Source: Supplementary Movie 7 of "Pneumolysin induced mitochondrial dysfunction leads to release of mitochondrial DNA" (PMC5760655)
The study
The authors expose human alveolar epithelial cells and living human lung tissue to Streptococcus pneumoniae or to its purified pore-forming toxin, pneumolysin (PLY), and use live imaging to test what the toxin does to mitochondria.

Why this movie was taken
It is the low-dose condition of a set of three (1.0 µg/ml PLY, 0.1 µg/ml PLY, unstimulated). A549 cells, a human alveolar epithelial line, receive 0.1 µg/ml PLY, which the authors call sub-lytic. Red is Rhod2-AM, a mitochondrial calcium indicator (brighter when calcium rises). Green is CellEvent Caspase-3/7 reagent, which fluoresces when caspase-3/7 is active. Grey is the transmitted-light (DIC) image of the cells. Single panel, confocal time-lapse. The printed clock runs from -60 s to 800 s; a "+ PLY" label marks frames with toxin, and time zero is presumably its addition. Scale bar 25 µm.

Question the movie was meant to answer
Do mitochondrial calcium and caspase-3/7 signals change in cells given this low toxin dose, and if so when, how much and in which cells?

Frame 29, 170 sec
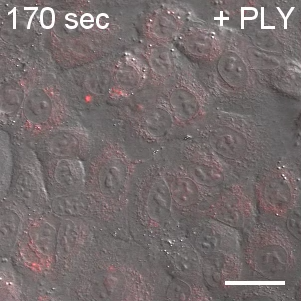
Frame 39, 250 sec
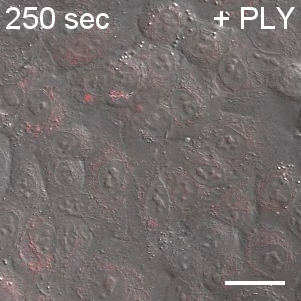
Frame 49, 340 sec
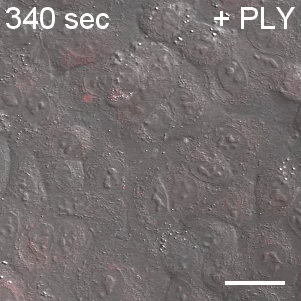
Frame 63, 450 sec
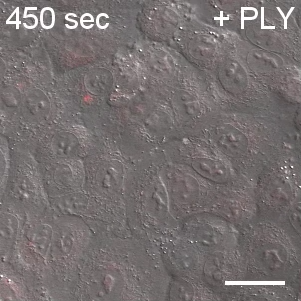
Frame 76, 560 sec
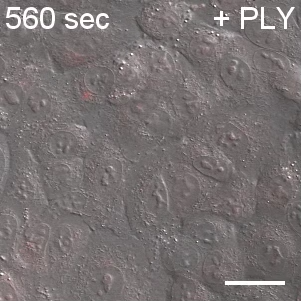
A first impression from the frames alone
Nucleoli gain lasting relief during the calcium load and do not revert when Rhod2 recovers. Seen: nucleoli are faint at baseline and at 20-50 s, stand out as thick bodies in most nuclei from about 100-130 s, and stay that way to 800 s although Rhod2 is near rest by about 340 s. Cells of different height change together, and the notes report no such change in the unstimulated movie. DIC relief depends on refractive-index gradients, so a nucleolus could gain contrast through condensation or through dilution of the surrounding nucleoplasm. Inference: potassium loss, sodium or water entry, or calcium acting on chromatin may have reset nuclear density. This would be a nuclear effect of a sub-lytic toxin dose that outlasts the calcium signal, and the background does not mention it.

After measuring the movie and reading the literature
Low-dose pneumolysin makes nucleoli stand out lastingly
In two of three filmed fields of lung-line cells given a low toxin dose, nucleoli became sharply visible in most measured nuclei within about two to five minutes and stayed so to the end of filming, while two untreated fields did not change.

Nucleoli are dense bodies in the nucleus; DIC shows them in relief when their density differs from their surroundings. The decisive tests, vehicle addition with the same focus disturbance and z-stacks, are not available, so what follows is an optical finding whose cause is untested.

The observation holds. In Movie 7, relief inside 17 tracked nuclei is 0.94 of baseline at 20-64 s, 1.19 at 100-130 s, 1.58 at 340-450 s and 1.62 at 680-800 s; 16 of 17 gain more than 20%. A finer band is less generous: 3 of 18 nuclei barely change. Rhod2 rises by 40 s and has mostly fallen by 340 s. The nuclear change lags calcium and largely outlasts it.

It recurs in Movie 10, the same dose with another dye (20/22), and is larger at 1.0 ug/ml in Movie 6 (14/15). Unstimulated Movies 8 and 11 show 0/12 and 1/18. Against it, Movie 13, also low dose but with calcein and cobalt, shows only 3/11. Its DIC is poor and no positive control was opened, so it is a non-repeat without a clear reason.

Focus is the serious rival. Toxin addition defocuses frame 9, and the unstimulated movies had no such disturbance. In Movie 10 fine detail drops after addition and returns in a jump at frames 24-25, at a probable encoder keyframe, so its timing is unused. In Movie 7 relief was not raised once focus returned, then climbed gradually with differing onsets. The ring outside nuclei rose 6-17% at the same scale but 21-26% in fine detail, so part of the gain is not nuclear. Caspase dye does not explain Movie 7, where nuclear green excess stays at zero; it may inflate Movie 6.

Nucleoli keep the polarity of dense granules. The whole nucleus gains a stronger DIC dipole in Movies 7 (14/17) and 6 (11/15), not clearly in Movie 10 (13/22). Chromatin drawing in, nuclear bulging and dilution cannot be separated, because DIC mixes thickness with index. Per-cell calcium peak does not predict relief.

Figure 3 and the text and supplement passages read do not mention nucleolar change. The nearest paper opened shows ATP depletion raising nucleolar index contrast in HeLa (PMC6679011); ATP depletion also compacts chromatin quickly (PMC3694102), and an ionophore-like compound condenses nuclei in 15 minutes (PMC9728397). What is left as new is the toxin, the dose and the timing. It is best classed as a new case of a known kind: a possible label-free sign that a dose called sub-lytic alters most nuclei in two of three fields.

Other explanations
1. Focus change at toxin addition (sole cause 0.1). For: frame 9 defocused; in Movie 10 fine detail falls to 0.82-0.90 of baseline until about 130 s, then recovers in a jump at frames 24-25 (relief 1.10 to 1.31, correlation 0.71); unstimulated movies had no addition disturbance and so do not control for this. Against: Movie 7 relief is 0.94 at 20-64 s after refocusing, then climbs gradually with differing onsets; the ring at nucleolar scale rises only 6-17%.
2. Video encoding (0.03 alone; contributes in Movie 10). Frame 24-25 also dips in unstimulated Movie 11 (0.82) without nuclear gain. Movie 10's timing is discarded; its lasting gain is not.
3. Rounding or bulging that presents the nucleus better (0.3, may coexist). For: dipole growth in Movies 7 and 6, late rounding. Against: Movie 10 gains relief without clear dipole growth; flat cells gain relief.
4. Caspase dye brightening nucleoli (0.02 in Movie 7: nuclear green minus blue stays 0). In Movie 6 green rises from about 1 to 34 and may inflate the effect.
5. Pure nucleoplasm dilution (0.2) or calcium-driven chromatin compaction (0.3) as mechanisms: not separable. Per-cell Rhod2 peak does not predict relief (rho 0.30, p = 0.23).

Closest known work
Nearest opened: PMC6679011, label-free tomography of HeLa: ATP depletion or transcription block enlarges the nucleolus-to-nucleoplasm refractive-index difference. Same kind of optical change; left as new here: a pore-forming toxin, A549 cells, a timed onset within minutes.
PMC3694102 (opened): ATP depletion rapidly compacts chromatin in living HeLa, free calcium rises, compaction persists with a calcium chelator. Plausible mechanism; no toxin, no nucleolar relief. The source paper reports that PLY alters ATP.
PMC9728397 (opened): a calcium-ionophore-like compound condenses nuclei within 15 min in rat fibroblasts without early death; different agent and Hoechst readout.
PMC8100145 (opened passages): 100 ng/ml PLY on A549, microvesicles and mitochondrial depolarization; no nuclear result in passages returned.
Abstract only: PMC4635527, ischemia reversibly compacts chromatin; PMC11169520, holography reads nucleolar material state.
No paper on nucleolar relief after pneumolysin or a related cytolysin found in searches 19-21, 29, 30, 33, 34.

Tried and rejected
Nuclear area from green signal in Movie 6: early masks include cytoplasm and traces are erratic, some rising; no shrinkage claim. Rhod2 peak against relief per cell: not significant. Movie 10 onset: discarded for the jump at frames 24-25. Whole-field contrast as a focus measure: weak, because granularity also rises (1.17 in Movie 7 at 800 s). In Movie 6 the ring also rises, to 1.56 at nucleolar scale at 170-260 s, before falling to 1.11, so its early rise is not nuclear-specific. Movie 13 as proof of cobalt protection: rejected; its DIC is blocky and overlaid by fluorescence, and no positive control (Movie 12) was opened; it still counts as a non-repeat, and its dipole fell in most nuclei (2/11 up). The last literature search was refused.

